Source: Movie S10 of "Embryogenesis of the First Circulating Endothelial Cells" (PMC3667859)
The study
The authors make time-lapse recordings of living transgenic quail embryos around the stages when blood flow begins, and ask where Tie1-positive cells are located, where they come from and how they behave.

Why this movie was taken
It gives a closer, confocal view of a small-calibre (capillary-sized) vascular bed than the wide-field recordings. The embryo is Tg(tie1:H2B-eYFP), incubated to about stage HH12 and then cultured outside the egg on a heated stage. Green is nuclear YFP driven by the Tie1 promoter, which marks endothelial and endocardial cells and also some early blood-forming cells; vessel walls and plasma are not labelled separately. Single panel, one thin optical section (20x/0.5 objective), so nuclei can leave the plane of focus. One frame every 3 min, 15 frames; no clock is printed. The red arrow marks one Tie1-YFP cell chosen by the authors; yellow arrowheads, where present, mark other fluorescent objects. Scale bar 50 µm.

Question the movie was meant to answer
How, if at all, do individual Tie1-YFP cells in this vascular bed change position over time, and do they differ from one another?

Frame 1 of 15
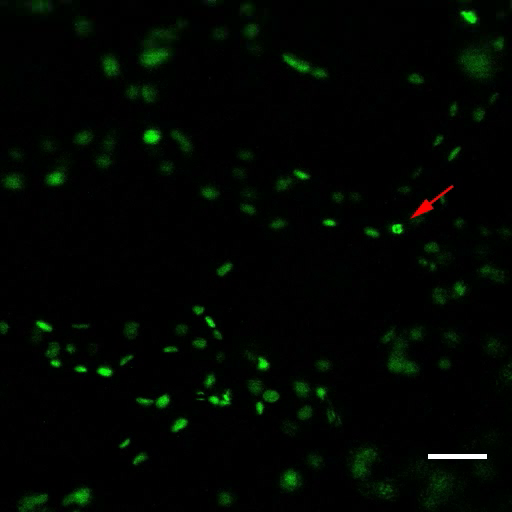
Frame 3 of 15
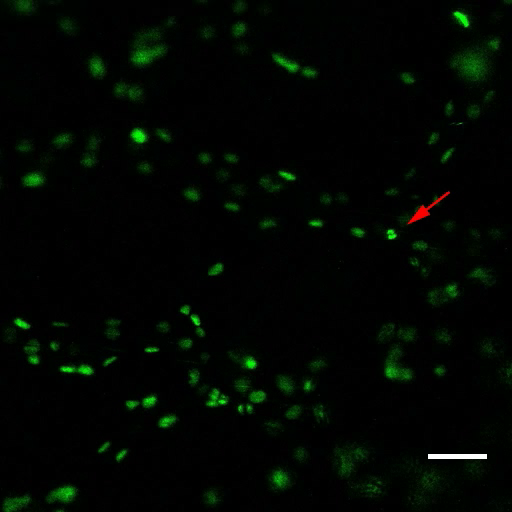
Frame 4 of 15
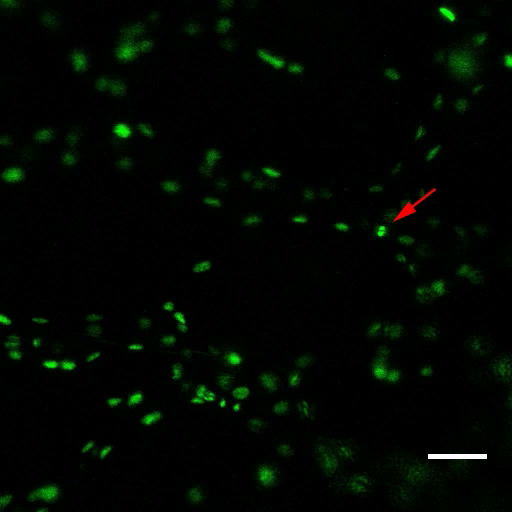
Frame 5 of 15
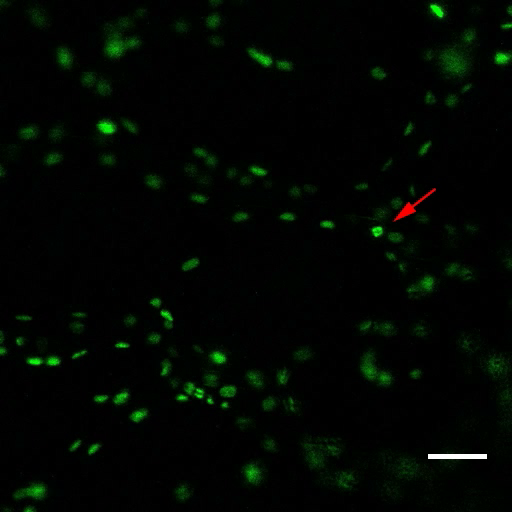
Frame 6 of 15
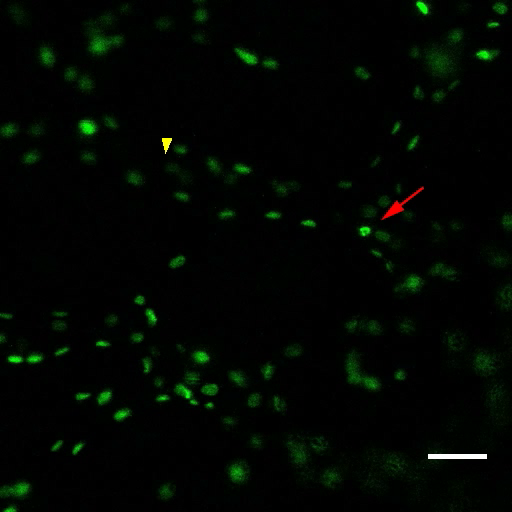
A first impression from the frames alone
Traveller speed points to adhesive crawling rather than rolling. Seen: the upper cell covers about 160-170 µm at about 4 µm/min, passing at least three residents that stay put, and the arrowed cell moves in bouts up to about 2.3 µm/min. Streaks from apparently flowing cells occur along the same strings (near the arrowed cell in frame 5, in the upper string in frames 7-8). Established: leukocyte rolling is normally micrometres per second or faster, whereas intravascular crawling is micrometres per minute. Inference: these cells sit in the crawling range, which weakens the slow-rolling alternative kept open in the notes. A Tie1-positive cell crawling over endothelium at flow onset could be an early blood-forming cell, a primitive macrophage, or an endothelial cell not integrated in the wall. Movement on the outer face of the vessel is not excluded.

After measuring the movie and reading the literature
Slow vessel travellers: crawling is not shown
In one quail embryo movie, two labelled cells creep along small vessels at about 2 and 4.5 micrometres per minute, hundreds of times slower than rolling measured for early blood cells in mouse, but the movie cannot say whether they crawl, are dragged by the flow, or lie inside the vessel at all.

The tests that would decide this were not possible: no flow arrest, no integrin blockade, no membrane or plasma label, no fast sampling. What follows rests on two cells in one movie.

In this small vessel bed most labelled nuclei stay put while a few travel. After subtracting neighbouring nuclei, the unmarked upper cell covers about 190 µm at 4.5 µm/min and the authors' arrowed cell 74 µm at 1.8 µm/min; 14 of 14 steps go forward in each. Eleven residents show median apparent steps of 0.3-0.7 µm/min, with single steps up to 1.95. The upper cell merges with residents and emerges beyond them, but its identity is inferred in frames 7-11, when the string is out of focus. The arrowed cell's slowest steps lie within resident error, so it may pause.

Six of six measured streaks slope the same way, although a cruder fit was unstable. If the scan runs from top to bottom, fast cells move right, as do both travellers; the source also says the arrowed cell moves with flow.

The first reader's objection to 'rolling' is sound on speed. Mouse macrophage progenitors roll at 25 µm/s, 330-850 times faster. Monocytes crawl at about 1-10 µm/min, and the source gives 0.01 µm/s for ordinary endothelial motility. Strong holding by the wall is the likeliest reading, but adhesion itself is inferred.

Crawling does not follow. A cell slowly dragged or peeled by flow would give the same speed and the downstream direction. In Movie S9 one marked cell shifts, lingers, shifts and vanishes within one 28.6 s frame, which suggests stepwise detachment; it is blurred and pauses over residents. Against a repeat, automatic S9 tracks never exceeded 2.2 µm/min over 10 min. Migration within the wall or on its outer face is also open. The paper's CD45- and dye-negative blood cells weaken a macrophage identity, but these two cells were not stained.

The arrowed cell, its slow movement and a speed of 0.04 µm/s are already printed. The nearest paper is therefore the source. What is left is a second, faster cell, drift-corrected tracks and the argument that the printed speed does not fit the printed mechanism. Only Fig. 3 was opened and it does not show this experiment; no figure is described as showing it. Sampling at seconds per frame with membrane and plasma labels, then stopping flow, would decide: continued movement means crawling, immediate arrest means drag.

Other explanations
1) Classical rolling (source's word), including fast rolls between long arrests, ~10%: continuous rolling at the mouse rate is 330-850 times too fast; 14 of 14 forward steps in the upper cell do not favour rare jumps, but 3 min sampling cannot exclude them and the arrowed cell may pause. Nuclear rotation was not readable. 2) Fast migration within the wall or on the outer face, ~20%: path follows the wall row, which fits this equally; against it, wall cells were reported moving upstream in the aorta (PMC2939056) and normal endothelial motility is slower, but aorta is not this bed. 3) Several nuclei entering focus in turn, ~5% for the whole upper track: frames 7-11 allow it; clean advance in frames 2-6 and 12-15 is against. It does not apply to the arrowed cell, which stays bright throughout. 4) Drift: rejected, motion remains after local subtraction and through drift reversal. 5) Primitive macrophage or leukocyte as the cell type: source found Tie1-YFP blood cells negative for CD45 and a phagocyte dye; the travellers themselves were not stained.

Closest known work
Nearest: PMC3667859 (source, opened): same arrowed cell, slow motion and speed; left as new are a second, faster unmarked cell, drift-corrected tracks and the argument against the word 'rolling'. PMC5758709 (passages opened): mouse yolk-sac pre-macrophages rolling at 25 µm/s; other cell, species and speed. PMC8485030 (passages opened): crawling monocytes, ~1-10 µm/min; similar speed, adult leukocytes, direction independent of flow in microvessels. PMC2939056 (passages opened): same quail line, wall cells going upstream in the aorta. PMC7478591 (passages opened): quail yolk-sac model with endothelial migration of 10-12 µm/h against flow.

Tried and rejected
Global registration alone: tissue deforms, so residents were subtracted locally. Per-column streak fit: unstable, including two slopes slightly negative (-0.022, -0.010); replaced by line-integral search, positive in 6 of 6. Automatic search for more travellers: one fast 6-frame chain, rejected by eye as hops in a nuclear cluster; the search also failed to recover the hand-tracked upper cell, so it says nothing about other or upstream travellers. S9 automatic tracks: at most 2.2 µm/min over 10 min. Nuclear rotation: arrowed nucleus is only ~10 px and changes every frame.

